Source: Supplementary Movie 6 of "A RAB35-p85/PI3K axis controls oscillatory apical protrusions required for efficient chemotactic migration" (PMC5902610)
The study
The authors study circular dorsal ruffles (CDRs), actin-rich protrusions restricted to the upper (apical) surface of cells, usually seen after growth factor stimulation. They change the level of the small GTPase RAB35 in cultured cells and test what this does to CDRs, cell protrusions and migration.

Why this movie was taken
It is part of the description of actin dynamics in cells made to express extra RAB35. The cells are mouse embryonic fibroblasts (MEFs) carrying doxycycline-inducible, HA-tagged human RAB35, with doxycycline added to switch it on. They also express EGFP-LifeAct, which labels filamentous actin (shown in greyscale, brighter where there is more label). The methods describe live imaging in complete medium on an inverted fluorescence microscope with a 20x objective. Single panel, a small field of view with no untreated control alongside. One frame every 30 s for 1 h; the printed clock runs from 00:00 to 01:00 (hours:minutes). Scale bar 10 µm.

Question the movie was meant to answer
How does the actin signal within one region of a RAB35-expressing cell behave over an hour?

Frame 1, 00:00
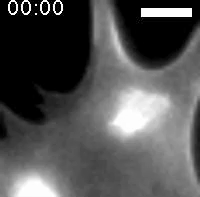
This is part of a fibroblast whose shape depends on actin filaments, constantly built and dismantled, and on myosin pulling on them. Branched, Arp2/3-driven assembly pushes out lamellipodia and ruffles, while contractile bundles brace the edges. In other fibroblasts, growth factors trigger CDRs through PI3K and Rac: actin walls rise from the dorsal membrane, commonly form a ring, then close within minutes to tens of minutes, helping internalise membrane and receptors. RAB35 cycles between GDP- and GTP-bound states and controls endosomal recycling; its effectors also link it to actin. With extra RAB35 induced, the movie asks whether a cell region holds its actin steady or repeatedly assembles and disassembles it.

At the start, the cell is spread and branched, with smooth concave margins between its arms. LifeAct enrichment along parts of these margins suggests actin bundles under tension. A thin, dim lamella with pointed tips projects from one side, but one frame cannot show whether it is advancing or retracting. Inside the margin lies a compact LifeAct-rich patch about 12 µm long, and a second mass is cut off by the field. The patch may be a dorsal ruffle, but it is filled rather than an open ring. Oblique streaks in it suggest folded, actin-rich membrane; saturation hides only its core, and cell thickness could add to its widefield signal.

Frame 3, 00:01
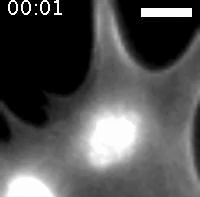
The actin in this patch is not a stable structure: it rearranges within a minute. The LifeAct-rich patch first stretches into a band about 15 µm long pointing toward the second mass, then gathers into a rounder, brighter clump. Its centre ends roughly 7 µm nearer that mass, and the region it left is now dim. Probably new branched filaments assemble on one side while cofilin-type severing clears the other, so the structure travels as an assembly wave, as dorsal ruffles do in other fibroblasts. A dorsal fold toppling over, or myosin pulling existing actin along, could look similar. The saturated core more than doubles, to about a third of the patch, so actin is becoming denser; the lumpy remainder still shows no open ring, so this is not clear CDR closure.

The lamella tip withdraws by about 2 µm, more than the slight shift of nearby margins, so local retraction probably outpaces protrusion there. The tension-bearing concave margins largely hold their shape, so the actin rearrangement is concentrated in the patch.

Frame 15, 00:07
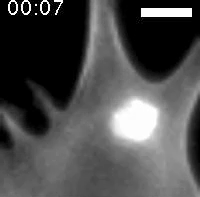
The LifeAct-rich patch runs through a cycle of spreading and gathering, fitting actin that is repeatedly assembled and disassembled. Its signal keeps building until 00:03, when its saturated part is about 11 µm across and hides all internal structure, then it draws out at 00:04–00:05 into a tapered wedge with a dimmer tail running beyond the field. The tail vanishes within a minute, and the patch compacts to about 8.5 µm by 00:07. Probably Arp2/3-driven assembly in a dorsal fold outpaced severing, then the balance reversed. No open ring is seen, but a companion movie of another RAB35-induced cell shows CDRs contracting into solid masses of about this size, so this may be a ruffle at a late, closed stage. A fold collapsing into a heap would look alike; a small motile cell lying on top cannot be excluded from these frames alone. The second mass left view by 00:03, whether dismantled or moved away.

The patch now sits about 5.5 µm back, away from that mass, so steady travel toward it no longer holds.

The cell's margins also shift inward by 1–3 µm, suggesting contraction. The lamella has narrowed to a spike whose tip advanced about 4 µm, mostly by 00:04, while its flanks withdrew.

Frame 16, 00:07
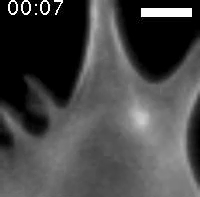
The dense actin patch is lost almost completely between two frames 30 s apart, leaving a spot about 3–4 µm across, much dimmer, inside its former footprint, with faint streaks running from either side. If the patch was a dorsal fold, severing and depolymerisation probably outran assembly, and the spot is its last core. Such speed is normal for these ruffles: in a companion movie of another RAB35-induced cell, CDRs contract into solid masses of similar size that lose most of their LifeAct signal within 30–60 s. Here no ring is seen narrowing and no vesicle is resolved, so this looks like the end of a CDR but membrane uptake is not shown. A small cell lying on top would have to detach and still leave a shrunken core in focus at the same place, which is less likely; the reading of actin assembly and disassembly is strengthened.

The cell's concave margins stay nearly in place, so its contractile bundles do not collapse with the patch. The spike's tip advances about 1 µm and a thin veil spreads along its flank, suggesting renewed local lamellipodial assembly after the earlier withdrawal.

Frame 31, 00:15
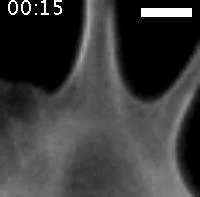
The cell now rebuilds its outline, protruding on the lamella side and drawing in on the other. The last LifeAct spot is gone by 00:08 and no dense patch returns through 00:15, so the dismantling at that site was complete, but repeated assembly there is still unproven. The cleared site settles to the brightness of the surrounding cell body.

At the lamella, the spike's tip fans out at 00:10–00:11, recedes by 00:12, and then a thin sheet fills the bay beside it by 00:15, advancing the edge there by about 8 µm. This stop-and-start growth probably reflects Rac- and Arp2/3-driven branched assembly, with new adhesions failing at first and then holding.

Meanwhile the opposite concave margins move inward by about 2–4 µm and the arm between them thins, while their actin-rich borders persist. Myosin contraction and adhesion loss probably pull them in. The long arm's outer stretch moves much less, so simple drift is unlikely; the body may be shifting toward the lamella.

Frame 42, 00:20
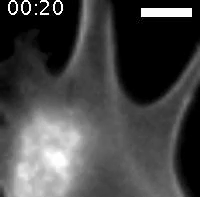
Dense actin returns to this region, abruptly: no patch is present through 00:18, then a lumpy LifeAct-rich mass about 8 by 5 µm appears inside the cell, near the field edge, at 00:19. By 00:20 it is about 13 µm wide and at least 16 µm long, and its front has advanced roughly 9 µm toward the cell edge. This recurrence supports repeated assembly more than my last note did. If it is dorsal ruffling, Rac probably activates Arp2/3 at many points, and the bright foci are thick folds. The front averages about 0.15 µm/s, fastest in its first 30 s, which fits new CDRs in other fibroblasts: they start near 0.13 µm/s and slow as they spread (PMC4289068). It is still a filled mass, not a ring, but growth from a small site fits an actin wave better than an overlying cell.

The lamella keeps protruding, partly by ruffling: its edge folds into a bright rim at 00:16, thins to a strand at 00:18, and lifts as a dense bar at 00:19. It then spreads into a ragged sheet reaching about 10 µm past its 00:15 edge. Lifted edges probably lacked adhesions. The concave margins on the other side barely move, so their earlier contraction has largely paused.

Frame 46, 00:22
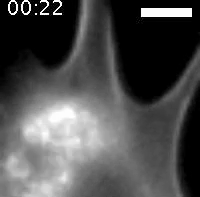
The actin mass stops being solid and becomes a changing network of separate foci. By 00:21 it has widened from about 13 to 19 µm, with LifeAct enriched around its edge and a dimmer centre: the first ring-like arrangement seen here, though broken and lumpy. That pattern would fit an outward-moving front of Arp2/3-driven dorsal folds, with severing clearing filaments behind it. The ring does not close neatly. By 00:22 the actin regroups into a bright front arc and trailing clusters around a gap, while the side facing the cell interior draws back by 1–2 µm, so loss probably outpaces assembly there. Foci reshuffling every 30 s match the micrometre-sized, quickly turning-over actin clusters that make up CDR fronts in other fibroblasts (PMC5481797), and are hard to explain by an overlying cell; vesicle uptake is not visible.

Meanwhile the lamella's ragged tip withdraws about 4 µm, so its latest advance did not hold, perhaps because adhesion was weak or actin resources shifted to the folds. The bay beside it fills slightly. The opposite concave margins hold, so this remodelling remains local.

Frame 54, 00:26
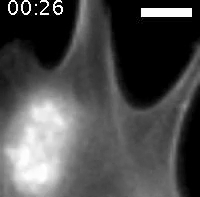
The dorsal actin mass stays active but shrinks to a smaller territory, so turnover continues while its net spread reverses. Its foci first scatter across the mass, then at 00:23 gather again around a dim centre, the clearest ring-like arrangement of this episode. That lasts one frame: the side facing the concave margins draws back by about 7 µm, mostly by 00:24, and the centre refills. The far end, which had run out of the field, rounds off inside it by 00:26, leaving a cluster about 12 by 18 µm.

Within it, LifeAct enrichment keeps regrouping: thick bars at 00:25, lumps around small dim gaps at 00:26. Probably Arp2/3-driven folds keep forming inside while severing outpaces assembly at the borders. In other fibroblasts, CDR fronts spread, reverse near the cell edge and contract (PMC5481797), and this shift from spreading to shrinking fits that course. The gaps could be cups between folds, but none is followed closing into a vesicle. The ring-like patterns were therefore transient.

The lamella pushes out a narrow projection, about 5 µm by 00:25, whose curled tip suggests weak adhesion; by 00:26 it is a shorter, broader sheet. The concave margins move only about 1 µm.

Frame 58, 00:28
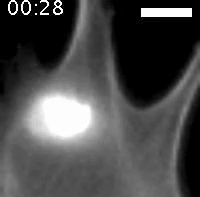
The actin-rich folds draw together into one dense mass. The open cluster, about 12 by 18 µm, loses its far end and its gaps within the first minute, is almost round and about 10 µm across by 00:28, then reshapes to roughly 10 by 8 µm. Its centre shifts about 8 µm toward the base of the long arm, partly because the far end clears first.

LifeAct brightens as the area shrinks, so folds are probably being pulled together and stacked; my emphasis on severing at the borders was probably too strong. This is how CDRs contract in a companion movie of another RAB35-induced cell, where rings fill in and become solid, saturated masses of similar size. Here the starting cluster was not a clean ring, and saturation would hide trapped vesicles. An overlying cell rounding up is much less likely, because this mass grew from a small site and passed through a network of changing foci. Faint straight streaks appear where the mass had been, so it probably sat above actin bundles that stay in place.

The lamella thins to a ragged remnant, its flank withdrawing several micrometres, so the broader sheet did not hold. The concave margins stay put.

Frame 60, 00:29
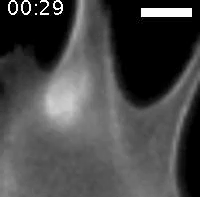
The dense actin mass collapses again, in two steps 30 s apart. It first draws out toward the base of the long arm, becoming a tapered body about 12 by 7 µm that stays saturated. By 00:29 most of its LifeAct signal has gone, leaving a dim core about 5–6 µm across within the same footprint, nearer the cell body, and a faint extension where the tapered end had been.

Because the signal fades largely in place, filament severing and depolymerisation probably now outpace assembly in a stacked dorsal fold. The order of events, spreading foci, then a compact saturated mass, then loss within about 30 s, follows the life of a CDR in a companion movie of another RAB35-induced cell, and the last two steps repeat what happened by 00:07. This supports repeated build-up and dismantling of dorsal actin. No closing ring or vesicle appears, so uptake remains unshown.

The lamella meanwhile refills its withdrawn flank with a thin sheet, while the concave margins' bundles hold. Freed actin might feed this protrusion, but the timing alone cannot show it.

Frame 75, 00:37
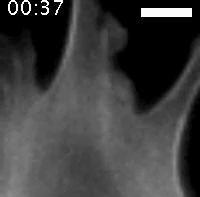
The cell moves its visible actin remodelling from the dorsal patch to its edges. The dim core is gone by 00:30 and no dense mass returns through 00:37, so the second collapse is complete, again without a closing ring.

The concave margin of the long arm, until now braced by its bundle, then starts to protrude. LifeAct brightens briefly at one point on the bundle at 00:33, and a ragged sheet emerges beside it at 00:34. A small lobe appears farther along the arm at 00:36, and by 00:37 both extend about 3–4 µm past the old edge. The bundle stays behind inside the cell, so probably Arp2/3-driven lamellipodia grow out beyond it without dismantling it.

The lamella narrows to ragged fingers by 00:33, then lengthens to about 4 µm past its 00:29 tip by 00:36, while the bay between it and the arm deepens by a similar amount. Its early shrinkage weakens my suggestion that freed patch actin feeds protrusion directly.

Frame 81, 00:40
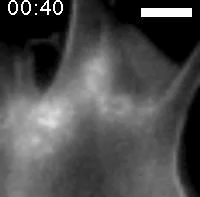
The cell restarts strong actin assembly inside its margins, at two separate sites. A LifeAct focus appears near the long arm's bundle by 00:38, as the edge lobes fold back. By 00:40 it has spread into a broken arc about 15 µm long, reaching toward the second arm's base, with a dim zone on its outer side and a small loop, about 4–5 µm wide, along it. A second patch, beginning around 00:39 near the lamella's base, widens to about 12 µm with several foci. Growth in place fits Rac- and Arp2/3-driven dorsal ruffling and makes an overlying cell unlikely here. The arc is CDR-like, but it is not a closed ring, and closure is not shown.

The margin also advances about 9 µm, mostly after 00:39, as a thin sheet bridges the bay between the arms. Protrusion and interior assembly thus rise together, so my suggested shift from dorsal patch to edges was only temporary.

The lamella's tip meanwhile curls into a thin strand bridging toward the arm, probably poorly attached.

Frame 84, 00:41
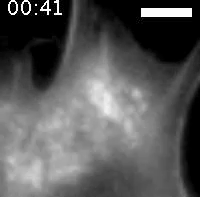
The dorsal actin now spreads as a wave over the cell body. The two patches join into one field of LifeAct-rich foci within about 30 s, and its inner front then moves steadily inward, roughly 8 µm in 1.5 min. This is near speeds reported for actin waves elsewhere. Foci regroup in every frame and the brightest actin near the lamella's base dims, so probably Arp2/3-driven folds form at the front while severing clears older ones. Myosin-driven inward flow could contribute, but would not readily explain the constant reshuffling.

The small loop breaks into foci rather than visibly closing. The arc does not become a ring either: by 00:41 its actin has gathered into a dense bar about 9 µm long, beside a broken chain of foci around small dim gaps.

The sheet bridging the arms first brightens along a band behind its edge, then at its rim, and withdraws about 3–4 µm. It probably folds back as a ruffle, so its advance did not hold.

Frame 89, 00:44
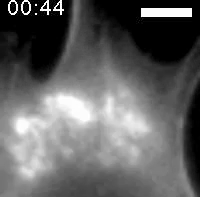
The dorsal actin wave now organises into the most convincing circular ruffle so far, then becomes lopsided. Foci clear from the middle of the field by 00:42, and within 1 min an irregular, nearly continuous LifeAct-rich rim surrounds a dim centre about 10 µm across. Probably Arp2/3-driven assembly persists at the rim while severing clears filaments inside.

The rim does not close neatly. From 00:43 it thickens into dense bars on the side facing the arms, while the side toward the cell interior weakens and draws back about 3 µm, so the inward wave has stalled. The centre refills patchily, without visible vesicles. The brightest bar also appears about 9 µm farther along the rim within 30 s, probably because folds assemble at a new site as the old one declines, although rapid folding could contribute.

The bridging strand breaks up and disappears, supporting weak attachment. The sheet between the arms withdraws another 1–2 µm, while the bracing margins hold.

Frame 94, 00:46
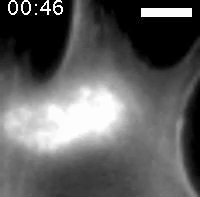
The folds of the dorsal ruffle now draw together into one dense mass, as at 00:28. Just after 00:44 the bright bar steepens into a wedge reaching the bay beside the long arm, and by 00:45 the wedge is gone. The field then splits into a dense lobe and a lobe about 10–12 µm across, whose LifeAct-rich rim briefly surrounds a gap 3–4 µm wide. Within 30 s that gap fills, and the lobe's outer border draws in about 5 µm by 00:46 as it merges with its neighbour.

This inward movement with filling is the closest approach to CDR closure so far. An actin front reversing and assembling inward, with folding, could produce it. Myosin pulling is not needed: in other fibroblasts CDRs propagate and close without myosin IIB (PMC5481797). Saturation hides any cup or vesicle. Brightening over a smaller area favours stacking and probably some new assembly over net loss.

The bracing margins hold, while the sheet between the arms withdraws about 1 µm, so the inward movement remains mainly dorsal.

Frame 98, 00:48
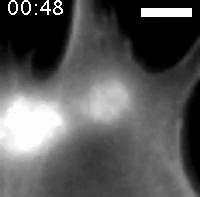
The cell shifts its dense actin from one dorsal site to another, with one dismantling while the other builds. The mass near the arms' base compacts to about 10 µm across by 00:47, as the lobe toward the lamella's base dims to scattered foci. The balance then reverses: a thick bar forms in that lobe and becomes a saturated mass about 12 µm wide by 00:48. The first mass breaks into foci and fades to a dim, mottled disc about 8 µm across.

Both sites coexist as the gap between them clears, so one mass did not simply slide across. Probably Arp2/3-driven folds assemble at the new site while severing wins at the old one; a shared limited resource, proposed to govern CDRs in other fibroblasts (PMC4289068), or refractory Rac signalling after assembly, could link them, but this is a guess. Opposite changes at two sites also make a single overlying cell less likely.

After filling in at 00:46, the first mass compacts and then fades, the order in which contracted CDRs end in a companion movie of another RAB35-induced cell. The disc shows neither a narrowing ring nor a resolved vesicle, so uptake is not shown. The bracing margins largely hold, so the remodelling stays mainly dorsal.

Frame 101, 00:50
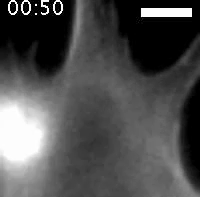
The cell finishes dismantling the dorsal actin near the arms' base, while the other mass stays dense and shifts away. The mottled disc loses most of its LifeAct signal within 30 s, fading roughly in place to a faint haze, and is gone 30 s later. No ring narrows and no vesicle appears, so severing and depolymerisation probably ended this ruffle without visible CDR closure. Parts of its former site now fall about 25–30% below their brightness in the quiet period before this episode, so loss of glare from the masses cannot explain it. That fits local depletion of F-actin: in other fibroblasts the area inside CDRs loses stress fibres and cortical actin (PMC5481797). A change in cell thickness could contribute.

The surviving mass first rounds up to about 10 by 12 µm, then its border facing the old site draws back about 4 µm as it crosses the field edge. Assembly on the far side, inward folding or bodily movement could each explain this; with part now hidden, its shrinkage cannot be judged. The lamella's curved spike lengthens by 1–2 µm, and the bracing margins hold, so turnover remains mainly dorsal.

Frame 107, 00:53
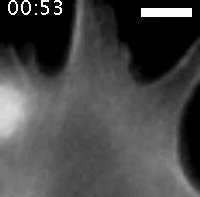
The cell now dismantles its second dorsal actin mass, in stages. The visible saturated part contracts from about 12 to 8 µm tall by 00:51, as the border facing the old site draws back a further 3 µm. It then stays dense for about 1.5 min before its LifeAct signal drops below saturation within the last 30 s, largely in place. Its whole outline shrinks only modestly in that step, from about 13 to 11 µm tall, so severing and depolymerisation probably overtake assembly through the mass rather than only at its border, although the part beyond the field, or a lift out of focus, could contribute. No ring or vesicle is resolved. Over the same minutes the dim former site of the first mass regains most of its earlier LifeAct signal, so cortical actin there is probably reassembling. Faint streaks at the cleared site fit actin bundles outlasting the ruffle, as at 00:28.

The edge between the arms withdraws gradually by about 2 µm, probably through myosin contraction, while a small lobe bulges about 1 µm from the long arm's flank. The lamella's spikes become blunter, with a thin sheet between them, so small edge protrusions continue as dorsal actin declines. The opposite concave margin and its bundle hold.

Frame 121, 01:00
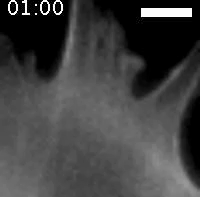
The cell completes its third loss of dorsal actin: the remaining mass is gone within about 30 s, during 00:53, and nothing dense returns by 01:00. Filament disassembly probably finishes a fold already fading in place, though escape beyond the field remains possible; no ring or vesicle appears.

Its edges stay active. The long arm's lobe spreads into a sheet about 3 µm farther out by 00:56, partly withdraws, then ends as a curled, LifeAct-rich fold, probably a poorly attached ruffle. Straight streaks along the arm fit bundles bracing it. The lamella curls at 00:56, then advances about 2 µm as a thin sheet. The bay between the arms deepens by 2–3 µm, mostly by 00:56, probably through contraction and adhesion loss.

Across the hour, dorsal actin is present at 00:00–00:07, 00:19–00:29 and 00:38–00:53, with gaps of about 12 and 8 min. Its three disappearances fall about 22 and 23 min apart, but three events cannot establish a rhythm. This supports repeated assembly and disassembly. Clear CDR closure with uptake is never shown, and without an untreated control the movie cannot attribute the cycling to RAB35.

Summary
This fibroblast combines lasting, tension-bearing actin bundles at its concave margins with short-lived actin assemblies inside them, probably dorsal folds built by Rac- and Arp2/3-driven branching and cleared by severing. Dense LifeAct masses occupied the region in three episodes. The first, already present at 00:00, condensed, collapsed abruptly around 00:07 and was gone by 00:08. The second appeared at 00:19, spread at about 0.15 µm/s, passed through broken, ring-like networks at 00:21–00:23, compacted by 00:28 and disappeared by 00:30. The third began at two sites around 00:38–00:39, spread as a wave, formed an irregular, nearly continuous rim around 00:42–00:43, and merged into a dense mass by 00:46. One site then faded while its neighbour grew, and all dense actin was lost during 00:53. The two episodes seen from their start followed one order: spreading foci, partial ring, compact mass, rapid loss; the first showed only the last two steps. Meanwhile the lamella repeatedly advanced, curled and withdrew, and from 00:34 ragged sheets grew past the long arm's bundle. Margins shifted by several micrometres, probably through myosin contraction and changing adhesion, but mostly kept actin-rich borders.

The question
Within one region, the actin signal repeatedly rises, reorganises and falls over the hour. Dense actin is present at 00:00–00:07, 00:19–00:29 and 00:38–00:53, with quiet gaps of about 12 and 8 min; three episodes are too few to call the cycling regular or irregular. The movie answers this descriptive question clearly: 00:00, 00:20 and 00:46 show dense actin, 00:29 shows it fading, and 01:00 shows it gone. It partly shows that these are CDRs. Rings are broken and brief here, best at 00:43, but the speeds, the turning-over foci and the spread-then-contract course match CDRs in other fibroblasts (PMC4289068, PMC5481797). In a companion movie another induced cell shows clear rings contracting into solid masses that fade within 30–60 s, while the uninduced cell beside it shows no such rings. Saturation and widefield imaging hide height and vesicles, so uptake is not shown. This movie has no control, and one companion pair of cells hints at, but cannot establish, dependence on RAB35.

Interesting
First, dense actin is lost largely in place within about 30–60 s, notably at 00:07 and 00:29, after compacting. This resembles the end of contracted CDRs in the companion cell, but whether membrane is taken up or the folds simply dissolve is unknown. Confidence is high for the fading, low for uptake. Unsaturated confocal stacks with a membrane marker and fluorescent dextran, plus cofilin depletion, would test it.

Second, from 00:46 to 00:48 one mass fades while its neighbour builds, and the vacated site then drops about 25–30% below its earlier quiet level before recovering by about 00:53. The sites may compete for actin or Arp2/3, or one may be refractory while its cortex is depleted. Confidence is moderate for the handover and the dimming, low for coupling; chance could explain one event. Rac and PIP3 sensors across many cells, with local Rac photoactivation, would test it.

Third, sheets emerge beyond the long arm's bundle from 00:34 while the bundle remains inside. Bracing and protrusion may coexist, with poor adhesion causing curling. Confidence is fairly high for the sequence, low for the cause. Paxillin imaging, with Arp2/3 and myosin inhibition separately, would test it.

